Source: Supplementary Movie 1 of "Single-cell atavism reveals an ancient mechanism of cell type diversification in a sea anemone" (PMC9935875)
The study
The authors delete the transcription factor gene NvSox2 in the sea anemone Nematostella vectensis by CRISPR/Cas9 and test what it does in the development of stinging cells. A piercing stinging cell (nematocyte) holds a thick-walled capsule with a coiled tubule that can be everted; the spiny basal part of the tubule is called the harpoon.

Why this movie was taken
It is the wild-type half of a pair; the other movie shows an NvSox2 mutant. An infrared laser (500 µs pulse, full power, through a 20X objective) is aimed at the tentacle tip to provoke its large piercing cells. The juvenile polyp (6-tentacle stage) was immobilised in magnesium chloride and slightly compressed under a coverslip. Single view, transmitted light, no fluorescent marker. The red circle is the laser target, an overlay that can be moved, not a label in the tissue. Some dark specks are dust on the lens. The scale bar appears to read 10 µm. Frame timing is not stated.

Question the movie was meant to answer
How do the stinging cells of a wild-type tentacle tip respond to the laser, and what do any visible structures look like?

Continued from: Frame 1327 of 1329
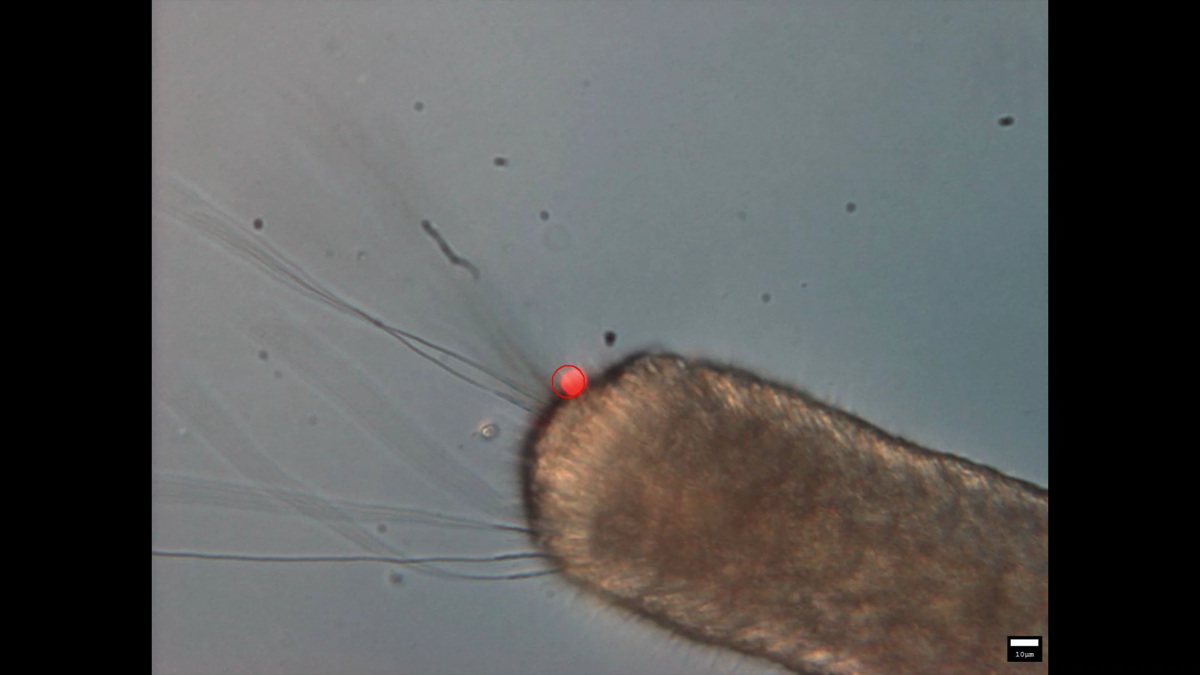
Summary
Nematocytes in the tentacle ectoderm store a coiled, inverted tubule in a pressurised capsule. From other work, opening the capsule ejects the stiff shaft, which everts first, and the tubule then turns inside out through it (PMC9205923).

Through frame 70 the tip shows no everted tubule. Between frames 73 and 85, several stinging cells at and just distal to the target discharge, sending tubules about 115 µm into the water. One pauses at about 20 µm, then from about frame 130 everts a thinner continuation that exceeds 100 µm by frame 169. From then until frame 994 no further capsule visibly fires, while the preparation shifts, probably for re-aiming. From frame 997 a second group fires at the target, nearly 50 µm from the first; its tubules reach about 130 µm by frame 1018 and level off at about 135–145 µm. Both sets remain rooted in the ectoderm through frame 1327, without retraction.

Laser heating or damage probably opened the capsules directly, although no pulse can be identified. Magnesium should suppress neural and muscular responses, so this tests stored weapons more than prey sensing.

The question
The movie answers most of this. Wild-type stinging cells clearly respond: small groups near the target evert long, thin tubules in two bursts (from frames 73 and 997). Individual tubules can be followed for 135–150 µm (frames 658, 799, 1117, 1285). Length alone does not identify them: published Nematostella tubules are 90–110 µm in basitrichs and about 180 µm in both mastigophores and spirocytes (PMC3145756).

Their structure is more telling. Tubules from both bursts are about twice as dark over their first 20 µm, ending abruptly (frames 301, 553, 1117, 1285, 1327). The boundary moves with the thread and fades only when the whole shaft defocuses (frame 967). It fits a harpoon, like the 20–25 µm spined base of basitrichs, and is not expected of a spineless spirocyte tubule (PMC3145756). Spines and capsules are not resolved, so the harpoon is inferred. No conclusion about NvSox2 follows without the mutant.

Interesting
1. Discharge stays local: ectoderm between the two patches does not visibly fire (frames 169–1327). Capsules may be opened individually by damage, without spreading excitation. I am fairly sure of the pattern and unsure of the cause, because magnesium could block spread. Calcium imaging with recorded pulses, with and without magnesium, would test this.

2. Spent tubules stay attached while their outer parts swing in the water (frames 397, 967). Capsules probably remain lodged in the epithelium, which could tether prey. I am confident of the attachment and less so of its mechanism. Labelling capsules and supporting cells, then pulling tubules with calibrated force, would test what holds them.

3. The middle tubule everts in two stages, stopping at about 20 µm before a thinner part grows from its end (frames 79–169), whereas its neighbours extend without a visible pause. The stop matches the length of its dark base, so eversion may have stalled at the junction of harpoon and tubule. I am fairly confident of the pause, less of its cause, because out-of-focus length could be hidden. High-speed imaging with separate labels for shaft filaments and tubule wall would show where it stops.

